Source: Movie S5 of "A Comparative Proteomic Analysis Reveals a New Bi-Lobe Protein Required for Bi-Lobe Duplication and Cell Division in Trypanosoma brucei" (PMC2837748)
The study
The authors compare the proteins of two flagellum preparations from the single-celled parasite T. brucei, pick out a leucine-rich-repeat protein, TbLRRP1, and test its function by tetracycline-inducible RNA interference in procyclic (insect-stage) cells of the 29.13 line.

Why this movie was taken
It is one of a set of five sample movies used for tracking individual cells: a control and cells at 24, 48, 72 and 96 h after RNAi induction. This one is the 96 h sample. Cells were diluted in fresh medium to about 100,000 per ml, and 10 µl was loaded into a hemocytometer and viewed with a 20x NA 0.4 objective. It is a single panel in greyscale without fluorescent markers; the straight lines are the hemocytometer grid. The text says one image per second for 1 minute; the file has 39 frames, and the printed clock runs from 0 to 59.8 s, so the frame interval in this file is about 1.6 s. Scale bar 50 µm.

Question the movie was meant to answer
How do individual cells move, if at all, over one minute at this time after RNAi induction?

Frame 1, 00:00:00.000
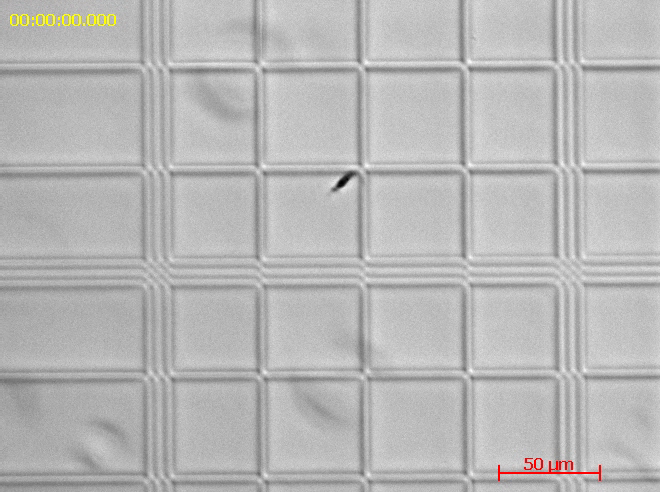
The system is the swimming procyclic trypanosome, an elongated cell driven by a single flagellum. From other work, the flagellum leaves a pocket near the posterior end and runs forward attached along the body, with its 9+2 axoneme flanked by a paraflagellar rod. Dynein-driven waves travelling mainly from tip to base pull the cell forward, flagellar tip leading, while the attachment makes the body twist and flex; base-to-tip waves help it reorient. Swimming therefore depends on both a beating axoneme and correct assembly and attachment of each new flagellum during division. RNAi has been depleting TbLRRP1 for 96 h, several division cycles in healthy cells, so inherited protein should be diluted. The test is whether cells still travel, or only wriggle or tumble. Loss of progress could come from a beating defect or, indirectly, from faulty flagellum positioning or division.

At time zero, one trypanosome lies in focus near the grid, slender, tapered and about 15 µm long, so it has kept an elongated shape. Its flagellum is not resolved here, so its attachment and beat are unknown. Several blurred arcs are probably cells higher in the fluid. One still frame cannot show whether any of them is swimming.

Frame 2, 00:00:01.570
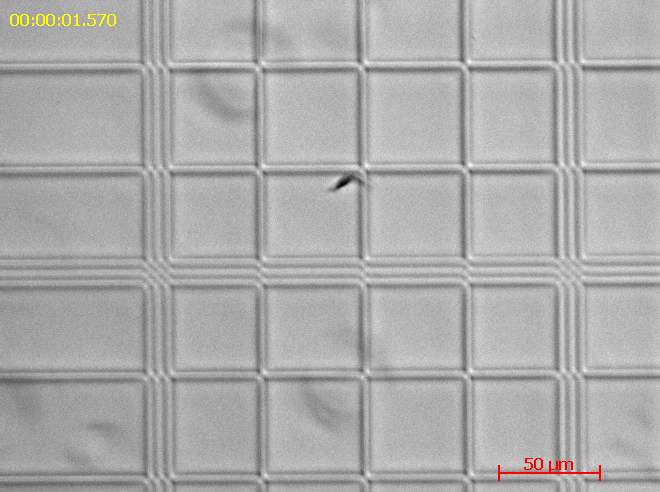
The focused trypanosome is flexing without travelling. Its thick body stays within about 2 µm of where it was, while one slender end, hidden or out of focus before, now hooks sharply away from it. Brownian motion should not bend a cell this much, so axonemal dyneins are probably still working, with the attached flagellum dragging the thin, probably anterior, end round. The bend makes the cell just over 20 µm long, so the earlier 15 µm missed this end.

Among the blurred cells, the lower-left one and the lower central arcs change curvature or tilt and shift by only a few micrometres, and the paired arcs in the upper part hardly move. A very faint cell below the top edge does travel, by about 8 µm. In other work, uninduced procyclic cells of the 29-13 line averaged 4.6 µm/s net over 10 s (PMC9536576), about 7 µm in this time, so the faint cell moves normally while the focused one does not. Beating without progress could mean uncoordinated or frequently reversing waves, faulty flagellum placement, unfinished division, or sticking to the glass. Healthy cells also pause and tumble, so one interval cannot establish a defect.

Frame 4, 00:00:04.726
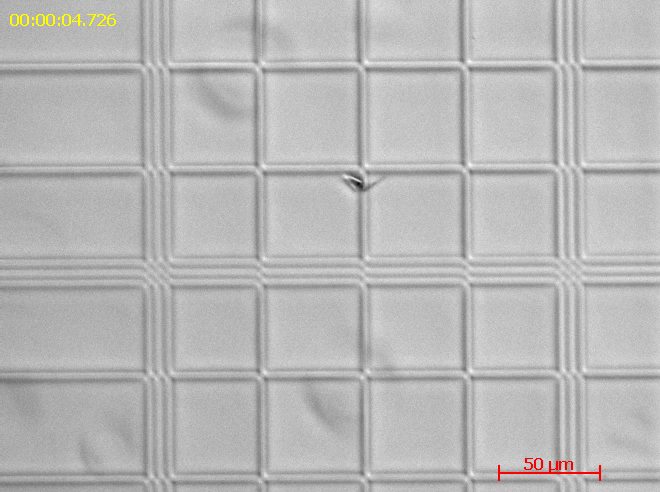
The focused trypanosome now makes a little headway while it keeps flexing. Both ends and the thick body shift about 6 to 8 µm, slender end leading, while the upper paired arcs stay put, so fluid drift is unlikely. That averages roughly 2 µm/s, shared about equally between the two halves of the interval, so the lack of travel noted earlier was not a lasting state of this cell. Thin-end-first movement supports that end being anterior, with tip-to-base waves probably pulling it.

The slender end also swings from one side, through nearly straight, to the other, so bending reverses rather than holding a fixed curve. The body's altered, folded-looking outline probably reflects twisting, though two flagella or unfinished division cannot be excluded.

Among the blurred cells, the faint one below the top edge keeps swimming, by about 17 µm at roughly 5 µm/s. The lower central arcs reshape nearly in place and the lower-left cell shifts by about 7 µm. Both show paired arcs separated in the same direction, so each pair is probably one defocused cell rather than two neighbours. Bending therefore persists after 96 h of RNAi, and travel differs from cell to cell.

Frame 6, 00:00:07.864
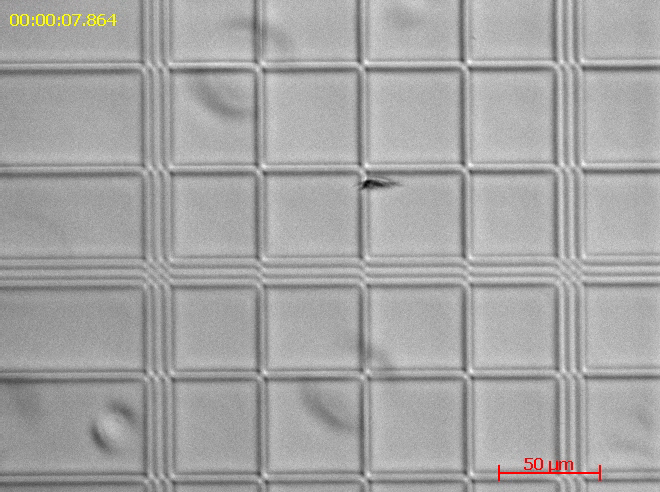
The focused trypanosome keeps advancing, still slender end first, so its flagellum is producing directed propulsion. Its body moves about 7 to 8 µm, roughly one-third of a cell length. About a third of this comes in the first half and the rest in the second, after the folded body opens out and lines up with its path. A likely explanation is a switch from reorienting bends to sustained tip-to-base waves, but individual waves are too fast to follow at this frame rate. At over 2 µm/s, this cell is moving persistently but slowly, which weakens the idea that it is stuck or only tumbling.

The trypanosome near the lower left changes from two faint arcs into a compact, sharper ring while its centre moves about 10 µm across the field, near 3 µm/s. It is therefore swimming in-plane and probably also rising or sinking toward focus, since its paired image becomes darker and sharper. The faint cell near the top edge covers about 16 µm, near 5 µm/s, and also sharpens. The upper paired arcs stay put, again arguing against drift. Motility thus varies between cells at 96 h, and without the control this cannot be assigned to TbLRRP1 loss.

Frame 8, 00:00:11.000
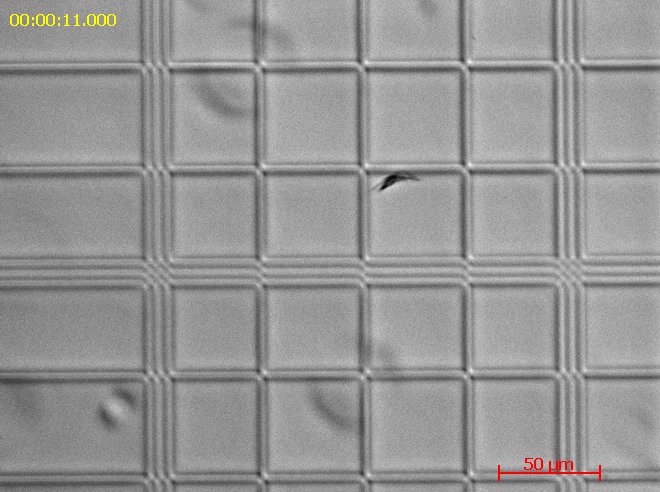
The focused trypanosome is now swimming steadily rather than in bursts: it covers about 8 to 9 µm, split almost evenly between the two halves, at nearly 3 µm/s. Its slender end still leads, and its bend reverses on the way, the front tilting to one side before the whole cell arches the other way. That fits ongoing axonemal beating with mostly tip-to-base waves. The rear end looks forked, perhaps because of twisting, a second flagellum or unfinished division.

The lower-left trypanosome blurs into two faint arcs and then returns as a sharper, more compact ring while shifting another 8 to 9 µm in its previous direction. It keeps its in-plane travel, near 3 µm/s, probably while tilting or changing depth. The cell near the top edge moves a further 12 µm or so and starts to cross the edge, while the upper paired arcs stay put, so shared drift is unlikely. Several cells thus keep propulsion at 96 h, alongside others that barely travel.

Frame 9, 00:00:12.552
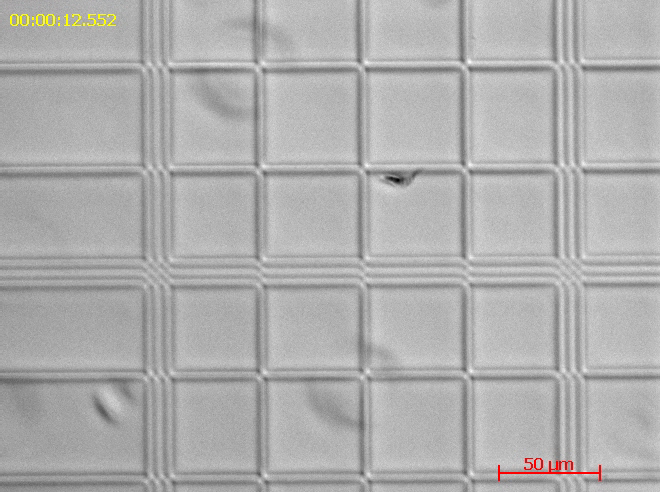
The focused trypanosome keeps beating, but over this interval more of the work goes into bending than travel. Its arch has flipped: the middle now sags while the slender front turns up the other way, and the rear swings in by about 5 µm. The thick body advances only 2 to 3 µm and the front tip's forward gain is smaller still, so the previous steady pace has slackened. Reversal of the whole-body bend fits dynein-driven waves passing along an attached flagellum, though one frame every 1.6 s cannot show their direction. The rear fork is less obvious now, so twisting may explain it, without excluding a second flagellum.

The lower-left trypanosome changes from a compact ring to an elongated streak and shifts only about 2 to 3 µm, probably by tilting to lie flatter. The cell at the top edge continues outward by several micrometres, while the upper paired arcs stay put. Cells still differ in how much propulsion they achieve.

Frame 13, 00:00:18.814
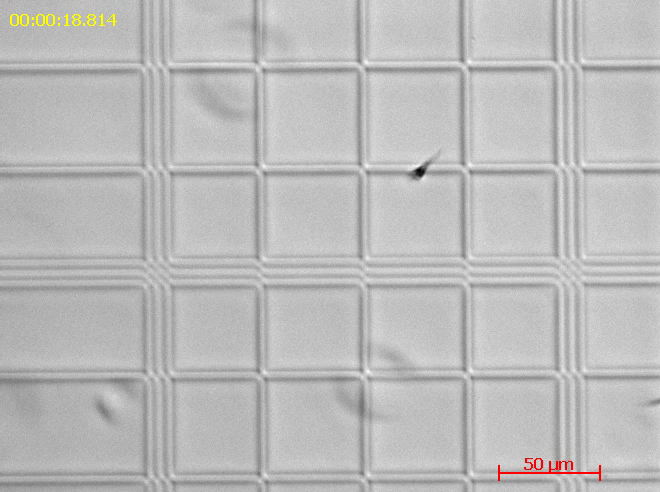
The focused trypanosome continues to propel itself, but in advance-and-bend episodes. Its thick body covers about 10 to 11 µm in 6.3 s, near 1.7 µm/s. Roughly 7 µm comes in the first half as the bent body straightens and arches. The body then nearly stalls while it shortens in outline and the front draws back, before a smaller advance leaves the slender front pointing about 45° off its previous line. This probably reflects tip-to-base propulsion interrupted by bending or rotation that resets heading; brief base-to-tip waves could contribute but are not resolved. The rear briefly looks forked again, so a second flagellum or unfinished division remains possible.

The lower-left trypanosome keeps changing tilt within a few micrometres, showing activity without progress. The lower central arcs shift and reshape, mixing displacement with tilt or depth change. A sharp, slender tip, probably another trypanosome, appears at the right edge, having swum in or risen or sunk into focus. The upper arcs stay put, so drift remains unlikely.

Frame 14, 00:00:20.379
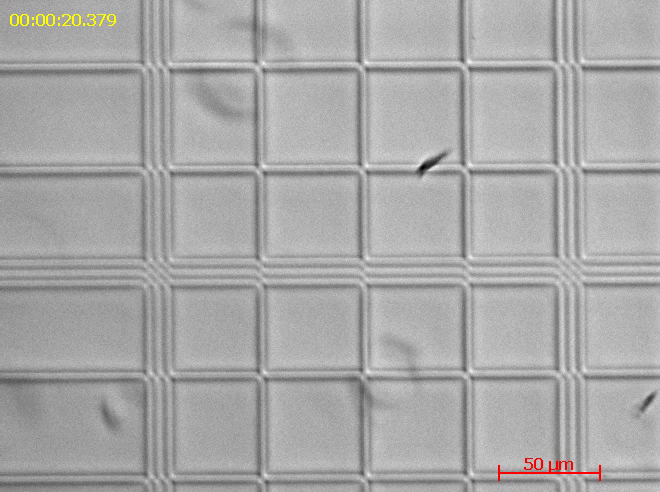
The focused trypanosome resumes travel along the heading set by its previous turn, which supports reading that stall as reorientation. Its shortened body opens into a tapered spindle aligned with the slender front; the rear is drawn forward about 5 µm while the front tip gains only about 3 µm. Much of this displacement is therefore unbending, probably accompanied by renewed tip-to-base propulsion. The rear no longer looks forked, which favours twisting over a second flagellum without settling it.

The object at the right edge is now clearly a slender trypanosome, and its visible part swings to a steeper angle, so it is also actively turning. The lower-left cell shifts about 5 µm after several seconds nearly in place, and its paired image spreads slightly, so it is probably starting to leave the focal plane.

The lower central arcs move about 6 µm together with almost unchanged spacing, as expected of a single defocused cell swimming at a steady depth. The upper pair again stays put, so these are independent movements, not drift.

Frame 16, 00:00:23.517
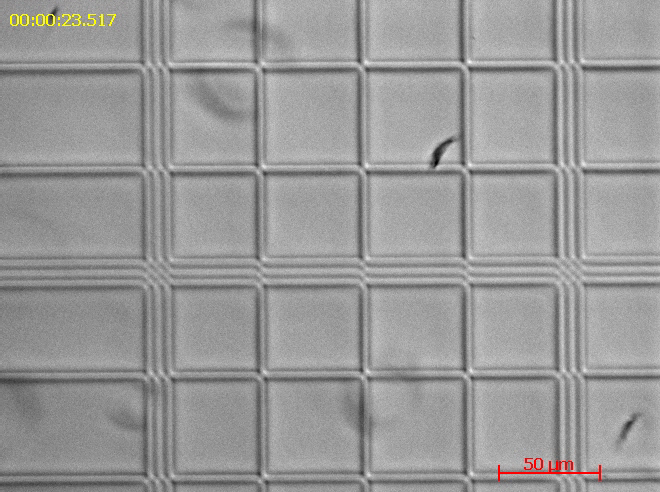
The focused trypanosome turns and advances in sequence, its flagellum-bearing front apparently setting the heading before the body follows. The slender front first swings to a steeper line while the rear lags; the rear then closes up by about 6 µm as the whole cell arches. The body gains about 7 µm, a little over 2 µm/s, consistent with tip-to-base propulsion, though the waves themselves are unresolved.

The right-hand trypanosome is the fastest focused swimmer so far: it moves about 15 µm into the field, near 5 µm/s, along its own long axis in both halves. Its faint, tapered end leads and is probably anterior. This supports its having swum in, and shows that substantial propulsion is still possible 96 h after RNAi induction, at least in a cell whose knockdown is unknown.

The lower-left and lower-central cells shift by roughly 10 µm and blur, so both are moving in-plane while probably leaving focus. A small sharp body, probably another trypanosome, appears near the top-left edge. The upper pair remains static.

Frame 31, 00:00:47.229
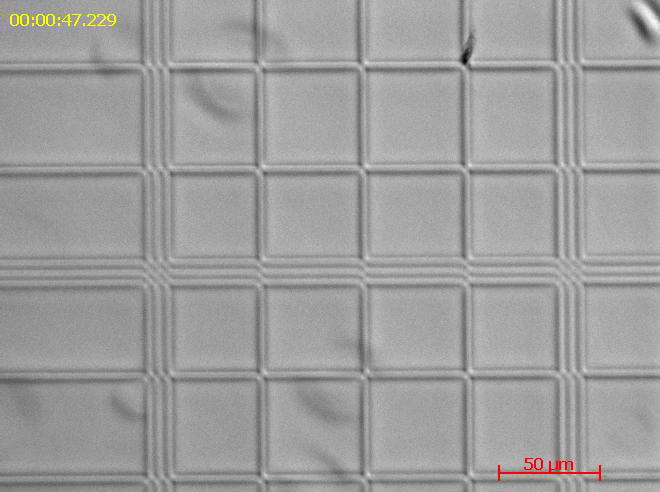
The small trypanosome that had just appeared near the top-left edge proves to be a strong swimmer and dominates this interval. It runs away from the edge at about 6 µm/s until about 31.5 s, slows to about 4 µm/s while turning through roughly a right angle, then runs on at about 10 to 12 µm/s and leaves across the top edge near 46 s. Its path is about 190 µm in 22 s. Slowing, turning and running again fits a brief reorientation followed by sustained tip-to-base beating, though the waves are not resolved. It doubles and sharpens on the way, so it also changes depth.

The main trypanosome pauses before it travels. For about 6 s it flexes almost in place, advancing near 0.7 µm/s while its rear looks looped or forked again. It then turns toward the top edge and averages about 2.6 µm/s, reaching 3 to 4 µm/s in the last few seconds. Its net travel is about 50 µm in 23.7 s, slender end first.

The right-hand trypanosome speeds up to about 6 µm/s and leaves across the lower edge by about 28 to 30 s. Two blurred cells enter, one across the top edge at upper left from about 35 s, and one at the right edge near the top from about 31 s; both then move slowly. The lower central cell drifts about 25 µm back toward where it began, and a further blurred cell enters from the lower edge in the last few seconds. The lower-left cell ends about 9 µm from where it was, and the upper pair remains fixed. Motility at 96 h thus spans fast runs, pauses and near-stillness.

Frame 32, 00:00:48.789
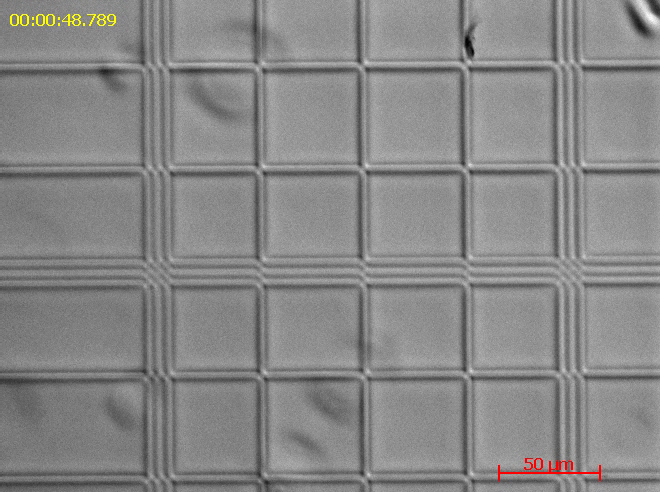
The main trypanosome keeps swimming while its bend changes, so propulsion and body flexing continue together. Its thick body advances about 5 µm, near 3 µm/s, in keeping with its recent pace. The body swings almost in line with its path while the slender front kinks relative to it, consistent with waves bending the attached front as the cell moves, although their direction is unresolved.

The blurred cell that entered from the lower edge is swimming fast: its leading arc shifts about 14 µm, near 9 µm/s, and a partner arc follows it in at the same angle as the other pairs, so this is probably one defocused cell. Near the top-right edge, another trypanosome bends from nearly straight into a hook with only a small shift, showing active flexing with little progress. The blurred upper-left cell leaves the place where it had hovered, shifts about 10 µm and becomes darker and more compact, probably by moving toward focus as it starts to swim. The lower-left cell straightens almost in place.

The upper pair remains fixed, so these varied movements are not drift. Flagellar activity clearly persists at 96 h, but its efficiency differs between cells.

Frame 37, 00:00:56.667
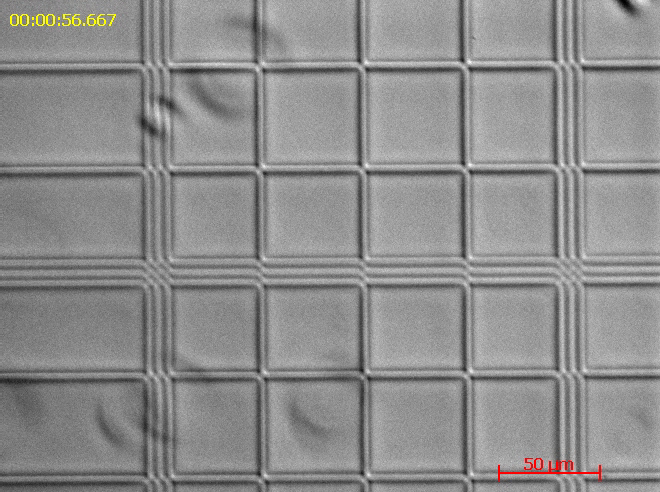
The parasites still convert beating into real travel, and the clearest case is the blurred cell that entered from the lower edge. It crosses the field toward the lower-left cell, covering roughly 70 µm in 7.9 s, near 9 µm/s, almost as fast as the earlier upper-left swimmer. Its two arcs keep moving together and spread slightly apart, as expected of one cell that is swimming while drifting further from focus. Such steady progress suggests predominantly tip-to-base waves, though none are resolved.

The main trypanosome keeps swimming at about 3 µm/s, flexing as it goes, until it leaves across the top edge between 55.1 and 56.7 s. The blurred upper-left cell has also begun a sustained run: it travels about 30 µm at nearly 4 µm/s while nearing focus, after hovering earlier. The cell near the top-right edge slides slowly out across the top.

The lower-left cell changes curvature and slides back by about 10 µm, and the upper pair stays fixed, excluding drift. Effective propulsion therefore persists in some cells at 96 h, perhaps those with preserved flagellar assembly or weaker knockdown, which this movie cannot distinguish.

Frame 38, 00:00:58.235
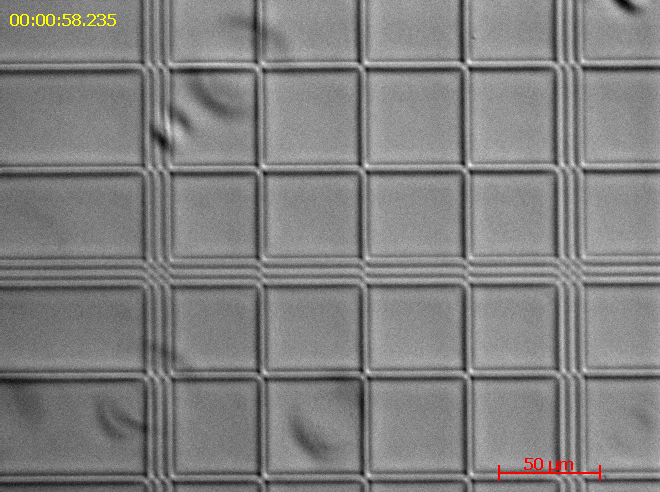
The parasites keep up their earlier, unequal motility, and paired blurred arcs help reveal motion in depth. The fast trypanosome still beats productively: its leading arc shifts about 11 to 12 µm past the lower-left cell, near 7 µm/s, so it continues its run with only slight slowing, probably driven mainly by tip-to-base waves. The upper-left cell also swims on, gaining about 7 µm at roughly 4 to 5 µm/s.

In the lower centre, the near arc darkens and moves about 7 µm while its partner hardly moves, so the spacing narrows slightly. This trypanosome is therefore probably moving toward the focal plane, tilting, or both. The lower-left cell makes little progress; the extra curve now meeting it comes from the fast cell, not from its own bending.

The immobile upper pair, separated in the same direction as the others, is probably one defocused cell or a piece of debris. Weak knockdown could explain the swimmers. So could a role for TbLRRP1 in building new structures rather than in the beat itself: a review links its depletion in procyclic cells to faulty kinetoplast segregation and implicates it in duplicating the basal body, flagellum attachment zone and Golgi (PMC4695855), so an already built flagellum might keep beating. This movie cannot separate these explanations.

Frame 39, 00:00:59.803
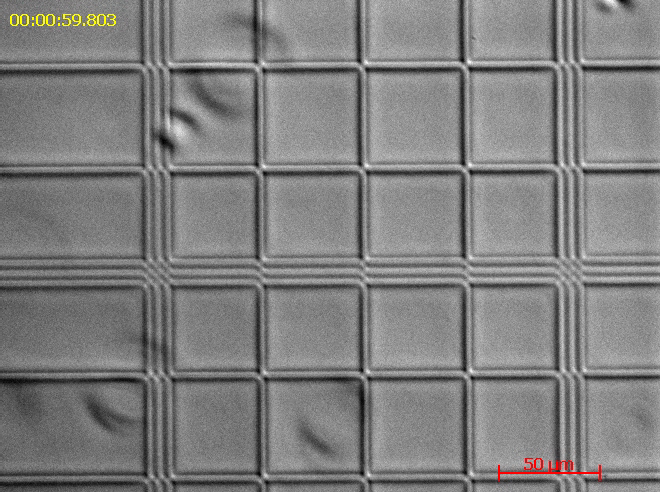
The trypanosomes end the minute as they have behaved throughout, some turning flagellar beating into travel and others mostly bending or turning. The fast swimmer keeps going: its clearer, upper arc moves about 10 to 11 µm beyond the grid junction, between 6 and 7 µm/s, on roughly its previous heading, while its partner now overlaps the lower-left cell. That overlap, rather than bending, probably explains the lower-left cell's thicker outline.

The upper-left cell gains only about 2 to 3 µm, so its run is slowing or turning. Its paired image keeps the same spacing and is no darker relative to the grid, so its depth has probably not changed. The lower-central cell becomes a shorter, straighter streak and moves only a few micrometres, suggesting a turn or tilt.

The upper pair remains still, again excluding drift. At 96 h, motility is therefore retained but uneven; whether TbLRRP1 depletion slows or disables some cells needs the control, more tracks and each cell's knockdown level.

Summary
A procyclic trypanosome swims by passing dynein-driven bends along a flagellum attached to its body. In other work, tip-to-base waves pull it forward and base-to-tip waves reorient it (PMC9536576); here the waves are not resolved. After 96 h of TbLRRP1 RNAi, the main cell flexed in place (0–1.6 s), advanced slender end first with brief stalls, nearly stopped (about 23.5–30 s), then swam at roughly 2.6–3 µm/s. It was about 90 µm from its start by 48.8 s, averaging about 1.9 µm/s, and left across the top edge by 56.7 s. A faint blurred cell crossed to the top edge at about 5 µm/s (0–11 s). A right-hand cell swam in and out again at 5–6 µm/s (18.8–28 s). A small, mostly sharp cell ran at about 6 µm/s, turned, then ran at 10–12 µm/s and left (23.5–45.7 s). A blurred cell entered from the lower edge at about 46–47 s and swam at near 9 µm/s, slowing to 6–7 µm/s by the end. Another blurred cell hovered at upper left, then swam at nearly 4 µm/s from about 47 s. The lower-left cell travelled about 22 µm in the first 12.6 s and then mostly wandered locally. The upper paired arcs, probably one object, did not travel, so drift cannot explain these movements.

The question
Individual cells move differently: several swim persistently, some alternate pauses and runs, others shift and bend locally, and the upper object, possibly debris, stays still. Motility is therefore clearly present 96 h after induction. Frames at 0, 23.5, 29.9 and 48.8 s show the main cell's progress and its long pause; 23.5–45.7 s show the fast small swimmer, and 47.2–59.8 s the fast blurred one. In the control movie of the same set, two focused cells made about 3.2 µm/s net over 48 s and 3.4 µm/s over 18 s. The main induced cell was slower than these, but other induced cells matched or exceeded them. Few cells, defocus, movement in depth and unknown knockdown in each cell mean that no speed or behaviour here can be attributed to TbLRRP1 loss.

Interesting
1. The main trypanosome alternates advances with pauses (notably 12.6–20.4 and 23.5–30 s) and the small swimmer slows as it turns (about 31–33 s), each resuming on a new heading. Switching wave direction could steer them. The alternation is clear, the mechanism uncertain; high-speed imaging of waves in control and induced cells would test it.

2. Speeds within this sample differ several-fold. Wall drag or adhesion could slow the main cell, which stayed sharp with the grid, but the small swimmer made 10–12 µm/s while also looking sharp, so depth alone is a weak explanation. Differences in knockdown, division stage or body stiffness remain possible. Tracking in three dimensions, with TbLRRP1 measured in the same cells, would test this.

3. The main cell's rear repeatedly looks forked or looped (11.0, 15.7 and about 30–31.5 s) but not at 20.4 s. Twisting is more likely, but a second flagellum or unfinished division remains possible, and a review implicates TbLRRP1 in duplicating flagellum-associated structures (PMC4695855). Confidence is low; flagellum and DNA labelling after tracking could link architecture to motility.

